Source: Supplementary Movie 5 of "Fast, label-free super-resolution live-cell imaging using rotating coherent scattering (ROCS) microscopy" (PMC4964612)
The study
The authors build a label-free microscope in which a 488 nm laser beam strikes the coverslip obliquely and circles through 360° during each camera exposure. They test it on living mouse macrophages and on small swimming bacteria.

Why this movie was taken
It applies the method to a very thin, moving cell. The supplement describes a single Spiroplasma melliferum, a wall-less helical bacterium about 200 nm thick; no mutant or drug treatment is mentioned. There is no fluorescent marker: brightness is laser light scattered where refractive index changes, on a dark background, and the blue-to-white colour is only a display of intensity. Illumination is by total internal reflection, so structures close to the coverslip are favoured. Single panel, 80 frames recorded at 100 Hz (10 ms apart), played back 10 times slowed; the printed clock runs from 0.00 to 0.79 s. Scale bar 2 µm. The paper does not identify any other bright objects in the field.

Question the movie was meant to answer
Does the shape of the bacterium's body change over time, and if so where along the body, in what way and how fast?

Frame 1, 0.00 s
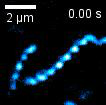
Spiroplasma melliferum is a helical bacterium with no cell wall and no flagella, so a membrane and an internal cytoskeleton hold its shape. From other work, a ribbon of fibril protein and MreB homologues runs along the inner side of the helix. Spiroplasmas swim when a stretch of helix switches handedness: the boundary forms a kink that travels along the body, turning the cell and pushing fluid backward. How the ribbon drives the switch is still debated. The movie asks whether such shape changes can be followed at 10 ms intervals.

At the start, the long cell holds a regular coil along most of its visible length. Its bright spots, about 0.7 µm apart, probably mark successive turns passing close to the coverslip, where the evanescent light is strongest, so their spacing approximates the helical pitch. Toward the part leaving the field, the axis bends sharply and the spots merge into a smoother, wavy band. This could be a kink, a passive bend or a stretch held at another height; one frame cannot decide, nor show handedness.

The shorter curved filament beside its free end has similar beading, about 0.65 µm apart. It may be a second spiroplasma or another part of the same one, since no continuous link is visible.

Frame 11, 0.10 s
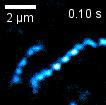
The long cell's free end has become its most changeable part, forming a sharp bend about one helical turn from the tip. The end starts nearly in line with the body, flicks to the side facing the short filament by 0.05 s, then crosses the axis, so that by 0.10 s its last 0.8–0.9 µm points the opposite way, bent about 60°. A bent end carried around as the body rotates would look like this, and handedness switching starting at the tip could drive it; passive flapping of a flexible tip remains possible. Beside the bend the turns blur together, through altered coiling, motion or lift from the coverslip.

The mid-body keeps its roughly 0.7 µm pitch, so the helix there is not visibly remodelled. The far bend stays nearly in place, arguing against a rapidly travelling kink there.

The short filament straightens, then curves again. Faint signal bridges the gap from 0.01 to 0.04 s, strongest at 0.03–0.04 s, but does not persist, so its relation to the long cell remains unsettled.

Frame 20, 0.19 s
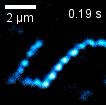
The long cell straightens its free end and then bends it the other way, with the bend now deeper in the body, as expected if a handedness boundary starts near the tip and travels inward. The earlier bend is gone by 0.12 s. A slight bend toward the short filament appears about 0.9 µm from the tip at 0.14 s and sharpens between 0.16 and 0.18 s. By 0.19 s it is about 60°, roughly 1.5 µm or two turns from the tip. That suggests about 10 µm/s, similar to kink speeds measured in other spiroplasma work, though a tip fading in and out of the evanescent field makes it approximate.

As the end swings one way, the adjoining body tilts the other, as force balance in fluid would require. Both sides keep beads 0.6–0.7 µm apart, so the coil apparently persists across the bend. Passive flapping fits the inward shift less well, but handedness remains unseen.

The short filament straightens; the long cell's tip nears its lower end without proving a connection.

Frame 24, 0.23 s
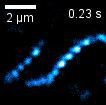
The spiroplasma holds its bent end for about 30 ms, then partly unbends within a single 10 ms step. The bend stays 1.4–1.5 µm from the visible tip at about 60–65° until 0.22 s. By 0.23 s it opens to roughly 40–45°, mainly because the elbow shifts about 0.4 µm while the tip hardly moves. The earlier 10 µm/s estimate therefore does not describe steady inward travel; the kink, if it is one, paused. Body rotation could turn the bend partly out of view, but elastic relaxation fits as well.

Beyond the bend, the end loses its beading and dims, probably because its turns lift, move or change coiling, while the mid-body keeps its 0.65–0.75 µm pitch.

The far bend, previously almost stationary, rounds into an arch whose crest lies nearer the field edge, so the whole body is readjusting.

The short filament hooks, then straightens with clear beads by 0.22 s as its upper end fades, probably lifting from the coverslip.

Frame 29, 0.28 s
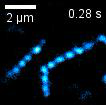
The spiroplasma straightens its free end, then bends it sharply to the opposite side, away from the short filament. The old bend opens almost in place and is gone by 0.25–0.26 s, so it did not visibly travel inward, which weakens the earlier propagation reading. A slight reverse bend appears at 0.27 s and reaches about 70° at 0.28 s, roughly 1.8 µm from the tip. The adjoining body tilts oppositely, again as force balance requires.

Blurred turns regain their beading on both sides of the new elbow, spaced about 0.6 µm in the end and 0.7 µm in the body, so the coil survives. A bend this sharp, formed mostly within 10 ms, probably reflects handedness switching or release of stored twist. A bent end carried around by rotation remains possible, especially as its visible length shortens at 0.27 s, then recovers.

The short filament stays straight as the tip swings away, arguing against a connection there.

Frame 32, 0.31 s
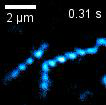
The spiroplasma now holds its new bend instead of flicking again: for 30 ms the elbow stays about 1.8 µm from the tip at roughly 65–75°, so any kink here is stalled. The body beyond the locked elbow swings about 10° away from its line between 0.29 and 0.30 s, then returns by about half, while the end turns only about 4°. Drag as the bent cell moves, or torque from the far bend, could drive this rocking.

The body's beads keep their 0.65–0.7 µm spacing and nearly their places relative to the elbow. Unless whole turns pass between frames, the body is not spinning much about its axis, so rotation explains the bend less well in this interval.

At the far arch, a dark gap gives way to a stepped link by 0.31 s, probably a turn settling toward the coverslip, though compression sharpens its edges. The tip dims, perhaps lifting. The short filament drifts about 0.2–0.3 µm, still separate from the elbow.

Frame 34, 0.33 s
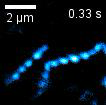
The spiroplasma starts to release its held bend, mainly by curving the free end rather than shifting the elbow along the body. The bend stays near 70° through 0.32 s, then opens to roughly 55° in the last 10 ms. Near the elbow the end turns little, while its outer part sweeps about 0.6 µm back toward the body's line. A flexible end lagging in viscous fluid, or stored twist being released, would fit. The dim tip looks slightly longer, probably because it returns toward the coverslip.

In the first 10 ms, the elbow and nearby body beads shift together 0.1–0.2 µm toward the far arch, keeping their 0.65–0.7 µm spacing. This looks more like the coiled body being carried along than a kink moving through it. Meanwhile the stepped far link smooths, and the arch crest with its descending limb comes into view. The far region is thus still deforming, possibly pushing or pulling the body.

The short filament stays straight and separate, and its upper end fades then returns.

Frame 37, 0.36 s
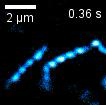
The spiroplasma does not finish releasing its free-end bend. The elbow moves only about 0.1 µm, and the end beside it stays bent about 60–65°, so the kink, if it is one, remains stalled. The swept outer part vanishes within 10 ms, cutting the visible end from about 2.2 to 1.4 µm, and the remainder turns smooth and dim. It has probably lifted from the coverslip, so real unbending cannot be separated from movement out of the evanescent field.

Meanwhile, the body pivots back about 12° around the elbow, regaining the angle it had at 0.28 s, with over half of the turn done by 0.34 s. Its beads first shift 0.2–0.3 µm toward the elbow, more than the elbow itself moves, then largely stop. The cell may be sliding back after its earlier shift, or the helix may have turned about a third of a revolution; pitch stays 0.6–0.7 µm.

The far arch sharpens into a bright apex with a straight descending limb, and a dark gap reopens beside it by 0.36 s. This suggests active bending or settling of that turn, with neighbouring coil lifting away. The short filament stays nearly straight and separate.

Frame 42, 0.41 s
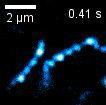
The long spiroplasma keeps its free-end bend but now reshapes at the far arch, so the two bends are not changing in step. The apex shifts about 0.4 µm toward the free end, mostly within the first 20 ms, while the two beads nearest the elbow move only about 0.1 µm. The stretch between the bends shortens from about 3.5 to 3.2 µm. The arch may thus be creeping along the body as a kink would, but an out-of-plane bow would also shorten it. Between arch and elbow, the last two beads dim and draw slightly closer, from 0.7 to about 0.6 µm apart, which tilt or slight local coil compression could explain. The dark gap fills and the descending limb levels out beyond the apex.

The free end stays bent about 60°. It regains about 0.5 µm of visible length at 0.38 s, then loses it, which supports lifting rather than unbending.

The short filament progressively bends its upper end upright by roughly 25°, keeping its beads. This independent bending favours a second spiroplasma, probably, though drag could contribute.

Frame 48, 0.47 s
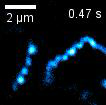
The long spiroplasma keeps both bends, but its body now slides and pivots slightly between them. From 0.43 s the body's beads move 0.2–0.3 µm toward the far arch and the elbow follows by about 0.2 µm, so this looks mainly like a coil carried along. The gap between the last bead and the apex still closes from about 0.9 to 0.65 µm, so the arch may also be creeping along the helix; body rotation could contribute. Beyond the arch, a steep step smooths into a straight limb.

The body turns roughly 5° while the end holds its direction, easing the elbow to about 55°. The beads near the arch regain 0.65 µm spacing by 0.43 s, favouring transient tilt over coil compression. By 0.47 s the crowding is nearer the elbow.

The short filament's bend spreads from its upper tip downward, then the whole filament straightens about 15° more upright, away from the long cell. This tip-first order would suit an inward-travelling kink in a separate spiroplasma, though passive bending remains possible.

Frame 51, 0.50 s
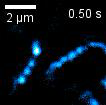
The long spiroplasma opens its free-end bend while its far arch retreats, so the arch is not a kink creeping steadily toward the free end, as I had suggested. The crest flattens and shifts about 0.6 µm toward the field edge, and its distance from the nearest visible body bead grows from 0.65 to about 0.95 µm. Between 0.48 and 0.49 s the body's beads jump by about half their spacing, so one frame step cannot show which way they went. Toward the arch, the whole body was simply carried along with it; away from the arch, the helix turned or the bend shifted along it. The turn beside the crest dims, probably lifting, which hides the bead that would decide.

In that same 10 ms, the stretch beyond the elbow swings to within about 25–35° of the body axis. The outer tip fades while still pointing aside, so full straightening is unproven.

The short filament leans about 7° back toward the long cell, but its upper tip stays upright, forming a roughly 35° bend at a brightened turn. This is further independent bending.

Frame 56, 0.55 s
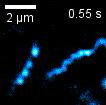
The long spiroplasma moves its bending from the free end into the body near the arch, becoming a zigzag. By 0.53 s the end lies in line with the body and brighter, so the straightening I left unproven now looks real. It then bends about 25-30° the opposite way by 0.55 s, roughly 1 µm from the tip.

Near the arch, the dim turn returns by 0.51 s, probably settling toward the coverslip. The adjoining coil sinks about 0.4 µm toward the arch's inner side and levels out, while a steep step forms up to the crest. Body beads nearly hold their places until 0.53 s, so local deformation explains this better than rotation or carriage. The bend stays near the same turn, so no travelling kink is evident. Its last two turns brighten and crowd to about 0.45 µm, through tilt or local coil tightening; stored twist or a handedness change could drive this.

The short filament drifts about 0.1 µm and partly relaxes its upper bend.

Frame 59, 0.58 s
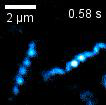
The long spiroplasma relaxes the step at its far arch and builds a new zigzag next to its free end. The crest sinks about 0.3 µm toward the body's line, mostly between 0.56 and 0.57 s, and the step becomes shallower. Much of the body shifts sideways by a similar amount, so part of this is carriage rather than reshaping.

The brightest turns lie about 1 µm closer to the free end by 0.57 s. That is several times faster than kink speeds known from other work, so the helix more likely rocks toward the coverslip there. The bright turns are again about 0.6 µm apart, making tilt likelier than the coil tightening I suggested.

A steep turn now joins body to end, about 1.4 µm from the tip. The outer end fades, then reappears as a smooth arc, bending in a way that handedness switching or drag could cause.

The short filament swings its lower tip inward, then straightens with five clear turns about 0.65-0.7 µm apart, so its coil survives bending too.

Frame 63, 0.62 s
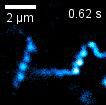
The long spiroplasma snaps into an N shape, bending both ends of the mid-body at once, so the two bends, previously out of step, now sharpen together. Until 0.60 s it levels the step near the arch into a gentle curve. Between 0.60 and 0.61 s the mid-body then swings steeply, the free-end elbow sharpens to about 65° and the far arch folds into a narrow apex, tightening further by 0.62 s.

In other spiroplasma work, kinks come in pairs, the first switching handedness and the second restoring it (PMC6244147), which could produce this, but handedness is unseen and buckling remains possible. Mid-body turns persist about 0.6–0.65 µm apart; the one beside the apex dims, probably lifting.

The elbow shifts about 0.5 µm toward the arch while the visible free end lengthens from 1.5 to about 2.8 µm. Much of that gain is the tip reappearing further out, probably settling, but the stretch to the arch also shortens from about 2.5 to 2.05 µm, so an inward-moving kink is possible. The turn nearest the elbow moves with it. That does not rule a kink out, because the helix is known to rotate oppositely on its two sides (PMC8432965), which would carry the apparent turns along. The free end's beading is gone, perhaps blurred by rapid rotation.

As that end nearly reaches it, the short filament slides about 0.3–0.4 µm along its own axis, pushed by flow or swimming; no lasting link appears.

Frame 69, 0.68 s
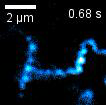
The long spiroplasma holds its N shape instead of releasing it, so both bends are nearly stalled while its free end meets the short filament. The mid-body turns up to 10° steeper and the elbow drifts roughly 0.25 µm away from the filament. Turns stay about 0.6 µm apart and the elbow keeps almost the same distance from the arch, about 2.0 µm, so this is mainly pivoting; its inward movement has slowed. The far apex opens into a rounder, continuous arch as the dim turn returns, probably settling toward the coverslip.

The free end regains faint beading by 0.66–0.67 s, perhaps because rotation slowed or its turns settled.

The filament's lower half shifts about 0.35 µm toward that end, mostly between 0.63 and 0.66 s, while its upper part moves little. From about 0.64 s a link persists. It joins the filament's side, which argues against one continuous unbranched helix and favours two cells touching or overlapping. Brief adhesion could pull the filament; flow or its own bending could too.

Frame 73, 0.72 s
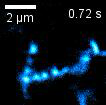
The long spiroplasma now relaxes its N shape as the free-end elbow both opens and moves inward again. The bend falls from about 75° to about 50°, mostly after 0.70 s. Meanwhile the elbow shifts about 0.25–0.3 µm farther toward the arch. Its distance from the contact grows from about 2.7 to 3.3 µm, and its distance from the arch shrinks from about 1.95 to 1.65 µm. Since 0.58 s it has covered about 1.1 µm in uneven steps, averaging near 8 µm/s, close to the 10–12 µm/s of kinks in other work (PMC6244147). This is the best sign so far of a kink running inward. The nearby turns move with it, so the cell sliding along its own axis could contribute, and handedness is still unseen. The free end then tilts about 13° and the mid-body leans over, as elastic recoil would also do.

The free end regains clear turns averaging 0.65 µm, which move little over the last 10 ms, so rapid spinning there is unlikely. Turns at the elbow smear instead, through motion or lift. The arch's near limb fades, rejoins and dims, so it probably lifts; unbending there is uncertain.

The free end's contact slides about 0.6 µm down the short filament, roughly one turn, while the filament's turns largely stay put. A moving contact strengthens the two-cell reading and weakens firm adhesion.

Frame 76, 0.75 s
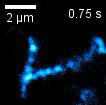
The long spiroplasma keeps opening its free-end elbow, from about 50° to roughly 20°, so its N shape is unfolding into a shallow curve. Counting from 0.70 s, the opening has taken about 50 ms, slower than the 10–20 ms snap that formed the N. Stored elastic strain relaxing against viscous drag would fit, although loss of a handedness boundary could also release it. The bend now fades without visibly reaching the arch, so any kink is lost from view rather than followed to the far end. Turns there blur and dim, probably lifting, so some bending may be hidden.

As the elbow opens, the arch shifts steadily about 0.35 µm toward the field edge, and the free end's turns follow by about 0.2 µm. The arch's near limb reconnects by 0.74 s with its apex still tightly folded, so its earlier fading was probably lift. The two bends therefore do not relax together.

The short filament's turns stay nearly in place beside the contact, while its upper tip reappears, probably settling toward the coverslip.

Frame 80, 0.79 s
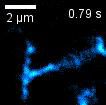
The long spiroplasma finishes straightening at its free-end elbow, from about 20° to nearly in line by 0.78 s. The turn beside the former elbow is distinct at 0.77–0.78 s, so lift is not simply hiding the bend. Full release therefore took about 70–80 ms, with most of the opening done in the first 50 ms. A fast opening with a slow tail suits elastic recoil against drag, though loss of a handedness boundary could trigger it.

The far arch stays folded while its near limb fades and reconnects. Free-end turns slip about 0.2 µm toward it, and the bright overlap at the contact separates into a turn on each cell, still linked. The mid-body finally blurs into a dim band, through lift or fast motion.

Over 0.79 s, bending concentrates at the free end and far arch, snapping within 10–20 ms and then often stalling, while the roughly 0.65 µm coil mostly survives. The N's elbow gave the clearest sign of kink travel, moving about 1.1 µm toward the arch between 0.58 and 0.72 s in uneven steps before fading. Handedness switching remains plausible but was not seen.

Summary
Spiroplasma melliferum has no wall or flagella, so an internal cytoskeleton of fibril protein and MreB homologues shapes its helix. In other work, it swims by switching helix handedness, which sends kinks along the body.

Here the long cell reshaped mainly at its free end and at a far arch. The free end bent to one side (0.05 s), then the other (0.10 s), back again (0.14-0.22 s), then sharply opposite to about 65-70° by 0.28 s. That bend stalled while the body rocked and slid, and it opened around 0.49-0.53 s. The arch shifted both ways along the cell. At 0.60-0.61 s the cell snapped into an N. Its elbow moved toward the arch, nearly paused from 0.63 to 0.68 s, moved on, and straightened by 0.78 s while the arch stayed folded. Most resolved turns stayed about 0.6-0.7 µm apart, with brief crowding to about 0.45 µm near the arch. The short filament, probably a second spiroplasma, bent independently and was touched or overlapped by the free end from about 0.64 s.

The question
Yes, the body's shape changes. Bends first formed mainly 1-2 µm from the free tip and at the far arch, while the mid-body more often pivoted or slid. The 0.28 and 0.62 s frames show this best against 0.00 s. Sharp bends appeared within 10-20 ms, near the limit of the frame rate, then often persisted for tens of milliseconds or longer.

The best evidence for a travelling kink is the elbow between 0.58 and 0.72 s. It moved about 1.1 µm toward the arch, near 8 µm/s on average, as its distance from the arch fell from about 2.5 to 1.65 µm. The visible free end lengthened from about 1.5 to 3.3 µm, partly because its tip came back into view. This agrees in direction and rough duration with the study's description of a kink running from the free end toward the far end in about 100 ms, and with kink speeds of 10-12 µm/s in other work (PMC6244147). It advanced in steps and faded before visibly reaching the arch. An earlier inward shift (0.14-0.19 s) did not continue. Handedness cannot be seen, so the switch itself is unproven, and some fading or length change probably reflects turns leaving the evanescent field.

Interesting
First, the turn nearest the N's elbow moved along with it. Counter-rotation of the helix on the two sides of a travelling kink would look like this, but so would a fixed bend on a cell sliding along its axis. Travel is favoured moderately, because the visible tip did not follow the elbow. Height-resolved imaging of a marked spot on the membrane would separate them.

Second, the free end's contact slid about one turn along the short filament (0.68-0.72 s). Two helices may slide past each other or adhere weakly. Two separate cells seem likely; physical contact is less certain, since they could simply overlap. Three-dimensional imaging of differently labelled cells would test it.

Third, the free end lost its beading around 0.62 s and regained clear turns by 0.72 s, while mid-body turns stayed visible. It may have spun rapidly, lifted or changed coiling. Confidence in any one cause is low. Kilohertz imaging and height-resolved tracking of each turn would discriminate, and could reveal handedness.

